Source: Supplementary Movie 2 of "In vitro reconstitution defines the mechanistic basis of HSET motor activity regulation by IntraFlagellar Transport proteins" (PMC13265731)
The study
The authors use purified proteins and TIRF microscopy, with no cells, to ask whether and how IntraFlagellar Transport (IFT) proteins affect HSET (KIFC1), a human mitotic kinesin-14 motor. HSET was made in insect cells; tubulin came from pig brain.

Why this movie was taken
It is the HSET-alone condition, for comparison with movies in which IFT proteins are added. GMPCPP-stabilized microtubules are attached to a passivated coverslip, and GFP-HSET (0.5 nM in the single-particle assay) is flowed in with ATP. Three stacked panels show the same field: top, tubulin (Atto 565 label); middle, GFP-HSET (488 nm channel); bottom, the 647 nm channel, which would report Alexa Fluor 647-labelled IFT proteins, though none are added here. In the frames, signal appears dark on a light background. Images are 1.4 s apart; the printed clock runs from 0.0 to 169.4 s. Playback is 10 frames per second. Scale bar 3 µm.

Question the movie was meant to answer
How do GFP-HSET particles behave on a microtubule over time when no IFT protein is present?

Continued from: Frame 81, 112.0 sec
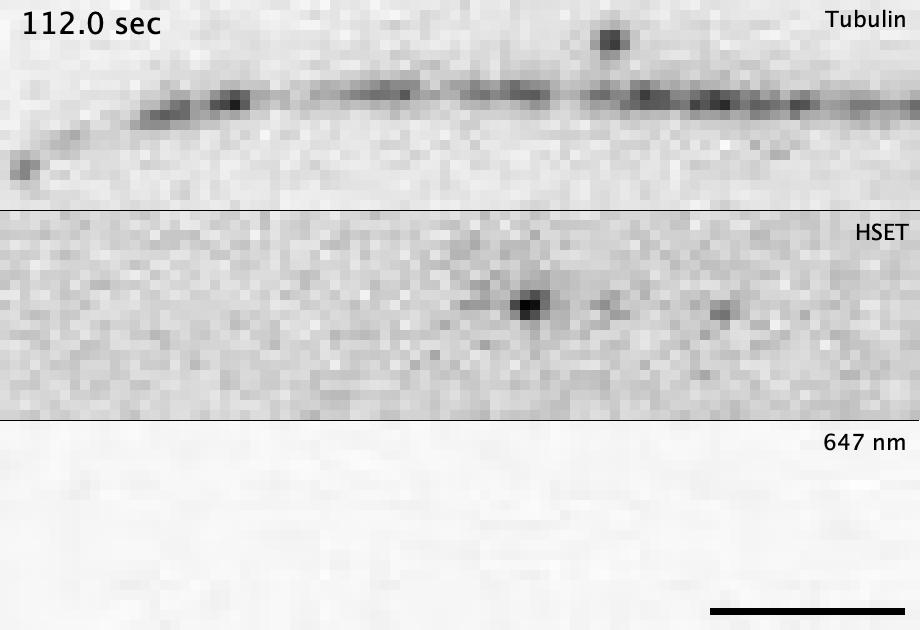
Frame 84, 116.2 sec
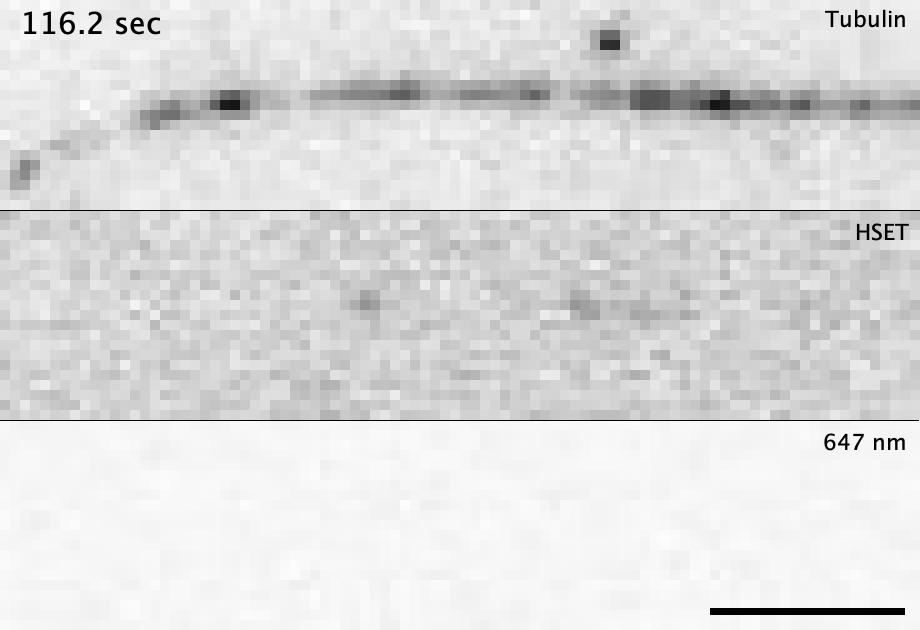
The strongly labelled HSET makes a short visit and disappears, and the long-held motor finally shifts. The strong spot stays compact while moving about 0.2 µm in each interval toward the curved end by 114.8 s, weakens, and is gone from that place at 116.2 s. Its average speed of roughly 0.13 µm/s is close to the 0.15 µm/s reported for moving HSET-tubulin clusters (PMC6037785), but two small moves in the same direction are also ordinary for tail-held diffusion. The fading without obvious smearing fits partial bleaching or loss of a motor from a small cluster, followed by unbinding.

A faint HSET spot then lies about 2 µm nearer the curved end. Diffusion at 0.1 µm²/s would rarely cover that distance in 1.4 s, so a separate landing or a hop through solution is more likely.

HSET is still at the long-held site at 114.8 s, now with a smear reaching toward the curved end. At 116.2 s only weak, spread signal lies on either side of it. The firm grip, about 41 s long from 74.2 s, has therefore probably given way to sliding or release; local exchange could look the same. The 647 channel remains blank.

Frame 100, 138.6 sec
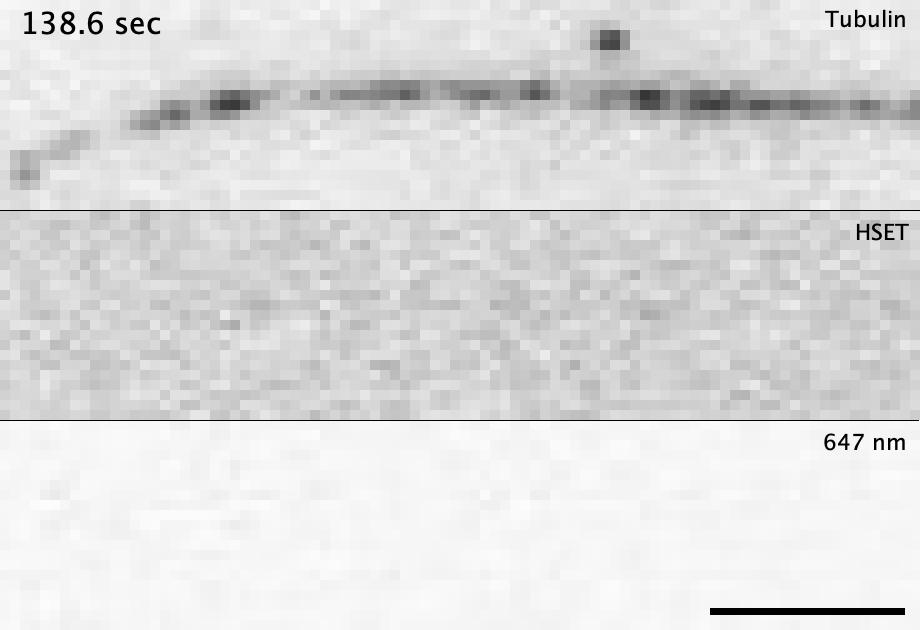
HSET is mobile again after the long hold, but moves slowly. At 117.6 s a compact spot lies about 0.5 µm beyond the former held site, away from the curved end, and could be the released motor or a new one. HSET can then be followed with few gaps to 137.2 s, typically shifting about 0.2 µm per 1.4 s and straying no more than about 0.8 µm overall. It is sharpest at 126.0 s, spreads into a streak roughly 1.5 µm long at 127.4 s, and drifts to about 0.6 µm farther from the curved end by 135.8 s. These steps imply a diffusion coefficient near 0.01-0.02 µm²/s, several times lower than early in the movie. A partial motor-domain grip, more than one contact, or motors exchanging over a short stretch could slow it this way.

Other HSET visits are brief: a smear near the departed strong spot at 117.6 s, a compact spot farther from the curved end at 127.4 s, and one nearer it at 128.8 s. Signals 2-3 µm toward the curved end are too weak to track.

At 138.6 s little HSET stands above background, although the tubulin signal is intact, so lattice loss or defocus is unlikely. One empty exposure cannot separate unbinding from fast sliding or bleaching. Nothing here shows sustained walking or cluster growth.

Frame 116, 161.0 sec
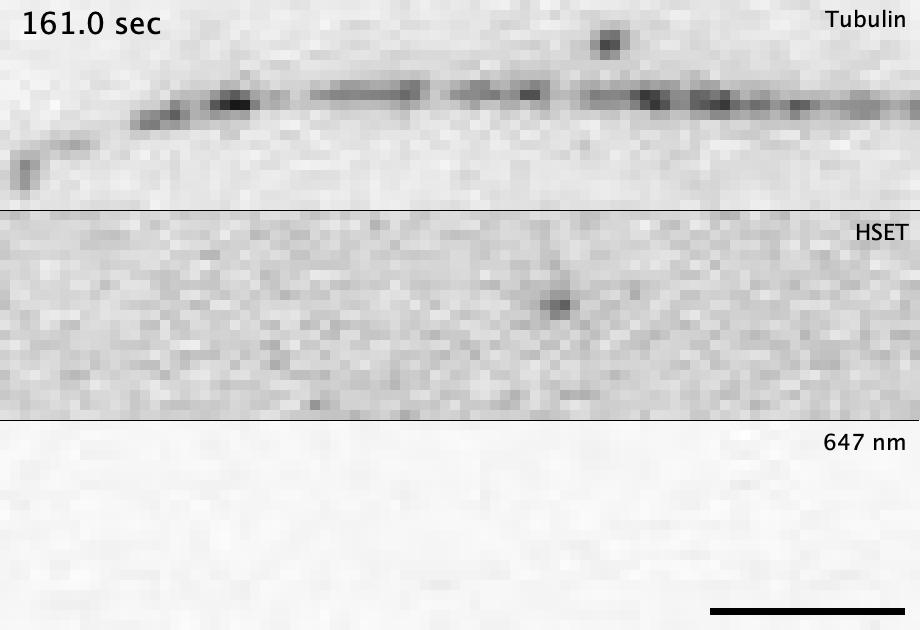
HSET reoccupies the lattice at once, so the nearly bare microtubule at 138.6 s was a momentary lull. At 140.0 s a spot lies within about 0.2 µm of the 137.2 s position, so the same motor may simply have blurred or blinked. From there HSET shifts toward the curved end at every interval to 147.0 s, about 0.9 µm in 7 s. That 0.13 µm/s is close to HSET's walking rate in other work, so a short motor-driven run is possible, but steps this small often share a direction by diffusion. By 142.8 s several other weak spots are spread along the microtubule, as expected for motors landing from solution.

The signal blurs at 148.4 s, and two spots about 2.3 µm apart follow at 149.8 s. A compact HSET particle dominates from 154.0 s and could be either, since it lies a little over 1 µm from each. It moves about 0.6 µm toward the curved end by 156.8 s, smears into two patches at 158.2 s, and at 161.0 s is compact within about 0.1 µm of its 156.8 s place. Motion followed by a stall fits diffusion better than sustained walking.

The particle now sits on a weakly labelled stretch of tubulin. A lattice defect might hold it there, but chance is equally possible. With 647 blank, no IFT protein is detected.

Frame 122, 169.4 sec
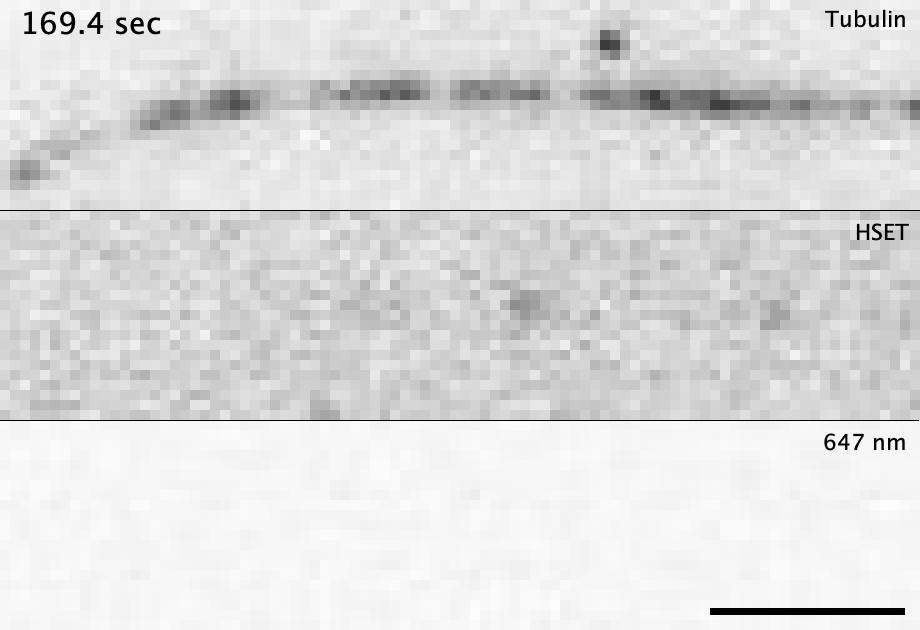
HSET ends the movie loosely bound and weak, wandering a short way with no sustained run. The compact particle fades by 162.4 s, and until 165.2 s HSET signal near the old site is barely above the faint standing signal of that stretch, so identity is uncertain from there. HSET then appears about 0.2 µm and next 0.4 µm nearer the curved end, recovering some strength by 168.0 s, and barely shifts by 169.4 s. The net 0.5 µm in 8.4 s is well within tail-held diffusion, though slow motor bias could be hidden in it. Its last position coincides with another place that has given a faint GFP signal for most of the movie, perhaps a preferred site or a fixed speck. The strongest HSET spots are now about half as strong as at the start, so bleaching probably contributes to the faint ending, alongside blur and exchange of motors. HSET also leaves the weakly labelled tubulin stretch, so any hold there was temporary.

Weak HSET spots farther along in both directions are probably brief visits.

Over 169 s with ATP, HSET alone binds, diffuses, stays locked at one site for about 41 s, and detaches, building no lasting cluster. On this one microtubule, that is the baseline for testing IFT proteins.

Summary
HSET grips microtubules through ATP-using motor domains and ATP-independent tails. Single dimers are known to diffuse, whereas motor groups can move directionally. Here the stabilized microtubule stays intact while GFP-HSET binds, wanders, locks and leaves. One particle drifts about 2.4 µm toward the curved end by 11.2 s, then moves back and forth, with reversals at 14.0, 23.8, 36.4 and 46.2 s and opposed moves of about 0.8 µm per 1.4 s between 54.6 and 61.6 s. Its diffusion coefficient, about 0.06–0.1 µm²/s, is near the 0.063 µm²/s reported for single HSET in low-salt buffer (PMC6037785). After a fast excursion at 65.8–68.6 s, HSET stays at one site from 74.2 to 114.8 s, about 41 s. A second, very strong spot at 112.0 s vanishes by 116.2 s. HSET then diffuses slowly beyond the held site until 137.2 s, is nearly absent only at 138.6 s, returns by 140.0 s, and is weakly bound at 169.4 s. No lasting cluster forms.

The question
Without IFT proteins, GFP-HSET mostly moves back and forth or holds still, with brief visits by other motors and no sustained run. The movie answers this partly. The early reversals and the opposed moves (54.6–61.6 s) support diffusion, 74.2–114.8 s shows prolonged arrest, and 112.0–116.2 s shows a brief visit. Short one-way stretches (0.0–11.2 s; 140.0–147.0 s, about 0.13 µm/s) could hide motor bias but are compatible with diffusion. HSET does not accumulate at the curved end, though polarity is unknown and the other end is out of view. Particle swaps, 1.4 s sampling, bleaching and a single microtubule limit the answer. This movie alone cannot show an IFT effect. In the companion IFT52/70 movie, HSET and IFT signals travel together in one-way runs of several µm at roughly 0.08–0.2 µm/s; none is apparent here or in the IFT46 movie.

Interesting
1. HSET spots at 53.2, 112.0 and 169.4 s lie within about 0.3 µm, at a place with faint GFP signal for most of the movie; two other such places lie about 0.8 and 4.5 µm farther from the curved end. These could be preferred lattice sites with rapid exchange, or fixed fluorescence. Confidence in true binding preference is low. Imaging before adding HSET, and mapping landings on many microtubules, would test it.

2. HSET alternates between fast diffusion (54.6–68.6 s), arrest (74.2–114.8 s) and slow diffusion (117.6–137.2 s), perhaps tail-held sliding versus motor-domain engagement. Confidence is moderate to high for different mobility modes, low for the cause, because motors may swap or touch the glass. Faster imaging of full-length, tailless and motor-dead HSET, in ATP, ADP or AMP-PNP, would help.

3. HSET spots vary greatly in strength, from 112.0 s (strongest) to 169.4 s (weak). Small clusters could form or motors could co-localize, but motion blur and bleaching may explain much of it. Confidence in clustering is low. Photobleaching step counts of immobilized HSET and two-colour mixing would test it.

